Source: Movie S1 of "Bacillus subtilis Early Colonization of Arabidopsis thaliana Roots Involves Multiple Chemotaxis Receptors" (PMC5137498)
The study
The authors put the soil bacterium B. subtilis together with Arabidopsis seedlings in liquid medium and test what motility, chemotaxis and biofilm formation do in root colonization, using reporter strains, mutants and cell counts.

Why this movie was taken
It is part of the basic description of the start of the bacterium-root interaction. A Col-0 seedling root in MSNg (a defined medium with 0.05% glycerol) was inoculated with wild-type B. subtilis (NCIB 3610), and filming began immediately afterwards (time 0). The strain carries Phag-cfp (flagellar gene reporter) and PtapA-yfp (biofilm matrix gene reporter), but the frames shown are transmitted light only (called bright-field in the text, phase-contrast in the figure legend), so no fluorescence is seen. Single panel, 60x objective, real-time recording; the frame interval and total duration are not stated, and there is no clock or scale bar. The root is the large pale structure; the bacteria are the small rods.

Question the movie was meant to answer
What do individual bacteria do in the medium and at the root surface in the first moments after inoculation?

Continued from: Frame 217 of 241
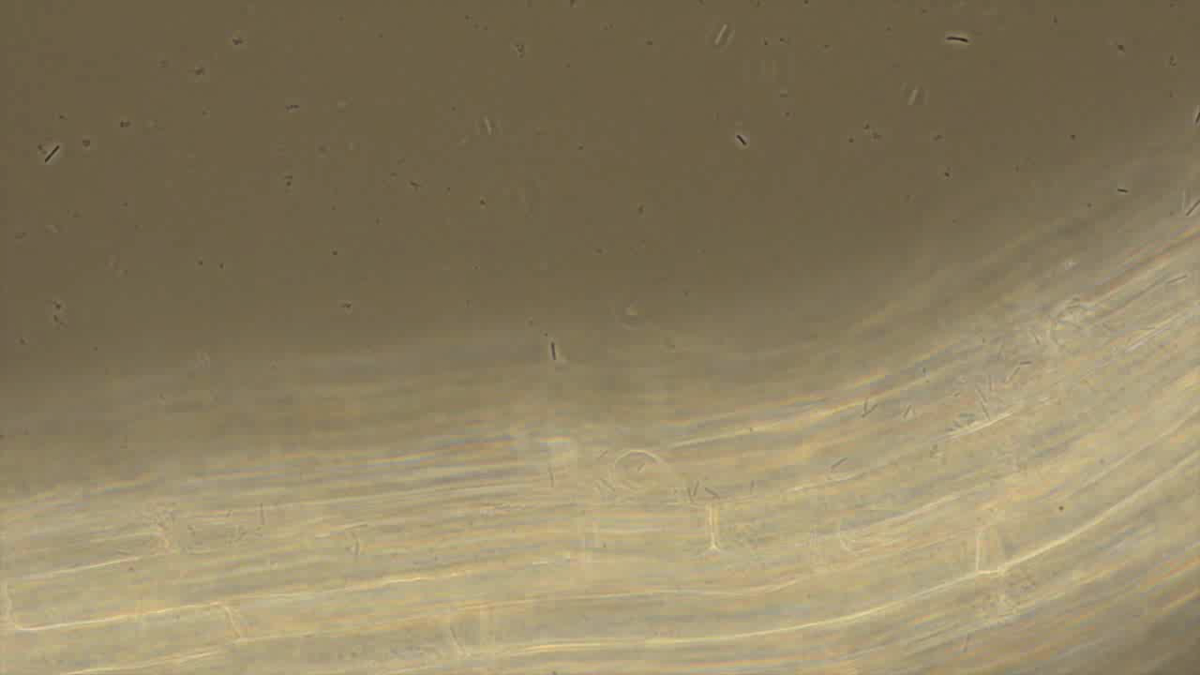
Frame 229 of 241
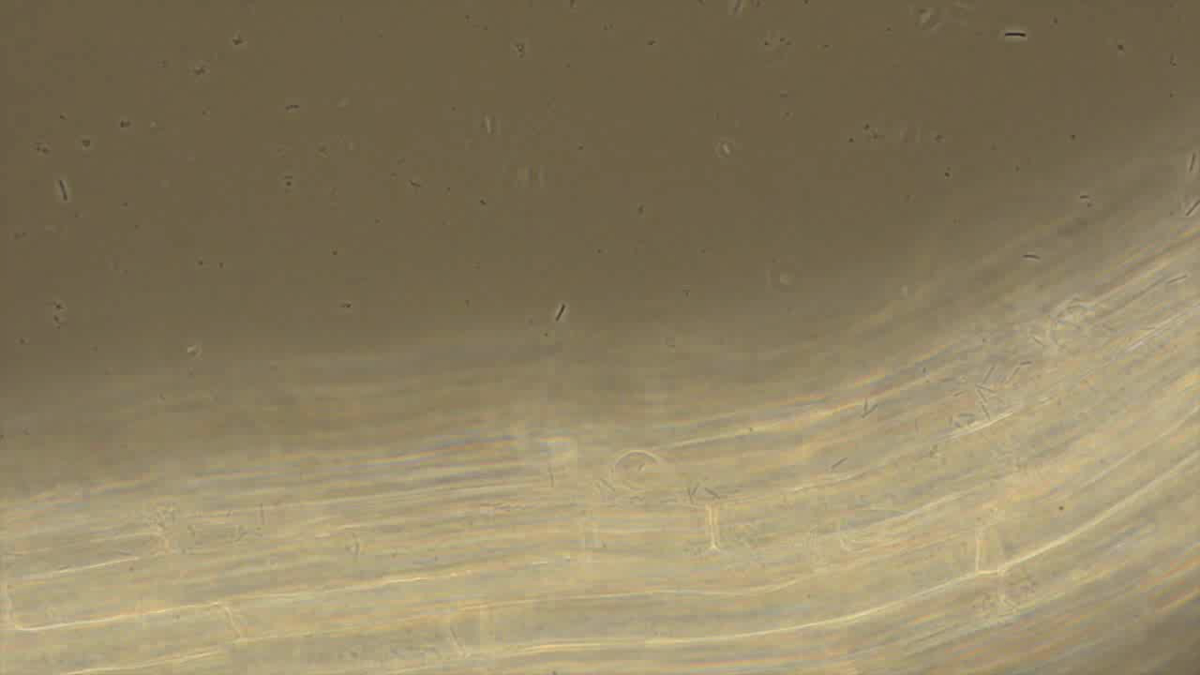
The bacterium that had been turning at the middle of the root margin has got under way: it swims outward about two body lengths, mostly along its axis, while its tilt rocks from side to side. This travel argues against a pole fixed to the glass. Flagella that were poorly bundled and have since regained coordinated thrust would fit better, with the rocking as body wobble.

In the medium, one rod advances steadily for nearly three lengths along the root and another moves about two lengths rootward as its axis swings, while a blurred rod heads outward. Visible traffic therefore still shows no net attraction. A weakly moving rod tips out of focus and drifts about one length, so if this is the stalled cell, a fixed tether becomes unlikely.

On the epidermis, the exchange continues. The rod that had stopped near the V by the bend swings flat and is gone, while elsewhere a rod slides along a side wall between epidermal cells and stops there. The faint rod beside the rounded outline fades, so its recruitment is not supported. The V at the end wall and the V near the bend both stay, and most other recruits hold.

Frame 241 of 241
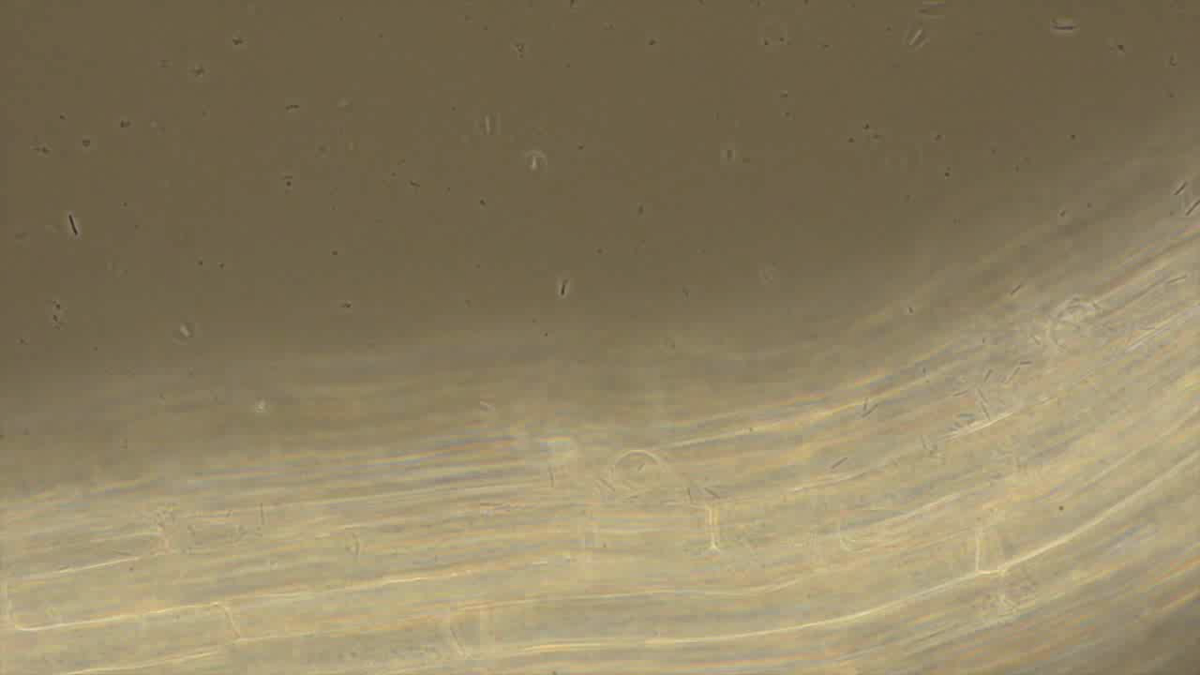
The bacterium that had left the middle of the root margin is losing pace again: it gains about one body length outward, mostly early, then nearly stalls as its axis swings through perpendicular to the root and partly back. Its drive is intermittent, so the restored thrust was brief; rotational diffusion may add to the swing.

Elsewhere, one rod runs nearly two lengths rootward and another about two along the root, both along their axes, while weakly moving neighbours rock, drift less than a length or fade. Visible traffic still shows no net attraction.

On the epidermis, the second rod of the V at the end wall fades away, but its first member, the V near the bend, the end-on cell and the rods along the side walls hold. The movie thus ends with free swimming around the root and a surface population that turns over. Most of it was there at the first frame, yet at least six rods that arrived during the filming are still in place, and several others came and left. This is single-cell, partly reversible attachment. Chemotactic bias or biofilm matrix would need longer observation or the reporters.

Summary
Wild-type *B. subtilis* around this Arabidopsis root exists in two states with slow exchange between them. Most free cells swim independently, by flagella: from frame 13 onward they run along their long axes at about two body lengths per 12 frames in differing directions, which flow alone would not produce. Runs alternate with slow or near-stationary turns (clearest in frames 153-169). Most long paths also curve, and 20 of the 24 that turn clearly do so counterclockwise as viewed, near the root and far from it. Such one-sided arcs are known for cells swimming close to a solid wall (PMC4438609), so many sharp swimmers are probably skimming the glass. Outward swimming exceeded rootward swimming in frames 73-121, then the two were near balance. Meetings between swimmers were transient.

Meanwhile, small groups on the epidermis, present at frame 1, mostly held position, but their membership changed. Single cells arrived and stayed: at an end wall and along a side wall (frames 85-97), beside an attached rod near the bend (97-109), end-on (about 128), by the bend group (150-157) and along a side wall (217-229). All six remain at frame 241. Others stayed for a time and were lost (one from frame 37 to about 130, one from 37 to about 200), and a few original cells disappeared (frames 84, 145, 181, 202). No biofilm formed.

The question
The movie answers the question well for behaviour. In the medium, individual bacteria are motile: they run, turn, arc and change depth (frames 13-61, 157-181), and motility varies between neighbours (frames 37, 133, 241). At the root, most visitors pass along the margin and leave (frames 85-121), but a small minority land: they glide in or sharpen at the surface, stop, and hold for tens of frames or to the end. Attachment is partly reversible, since some cells pivot about one end and some disappear, though focus loss could mimic a departure. Net attraction was not evident, but few paths, one focal plane, wall-induced curving and no control mean chemotaxis is neither shown nor excluded. Without fluorescence, reporter state is unknown.

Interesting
First, new arrivals settled at cell junctions and close to cells already attached. Local exudation, surface shape, sheltered contact or help from resident cells could favour these sites. I am confident of the arrivals, but not that the sites are preferred. Mapping many roots against random positions, with chemotaxis mutants and killed cells or beads, would test this.

Second, early attachment often looks polar. A rod that arrived by frame 37 swung upright and rocked about its lower end before it was lost by frame 205, and an original pair opened into a V at frame 169 before one member was missing at 181. From other work, bacterial adhesion is at first reversible and firms within minutes (PMC5491521). Confidence is moderate for pivoting and low for the cause. Fast z-stacks, washing, and flagellar or matrix mutants could separate the possibilities.

Third, some swimmers stall or rotate for long periods: one turned nearly half a circle in one sense, regained thrust and then lost it again (frames 199-241). Poor bundling or uneven flagellar number could explain this. Confidence is moderate for the behaviour and low for the cause. Labelled flagella, three-dimensional tracking and the Phag reporter would help.

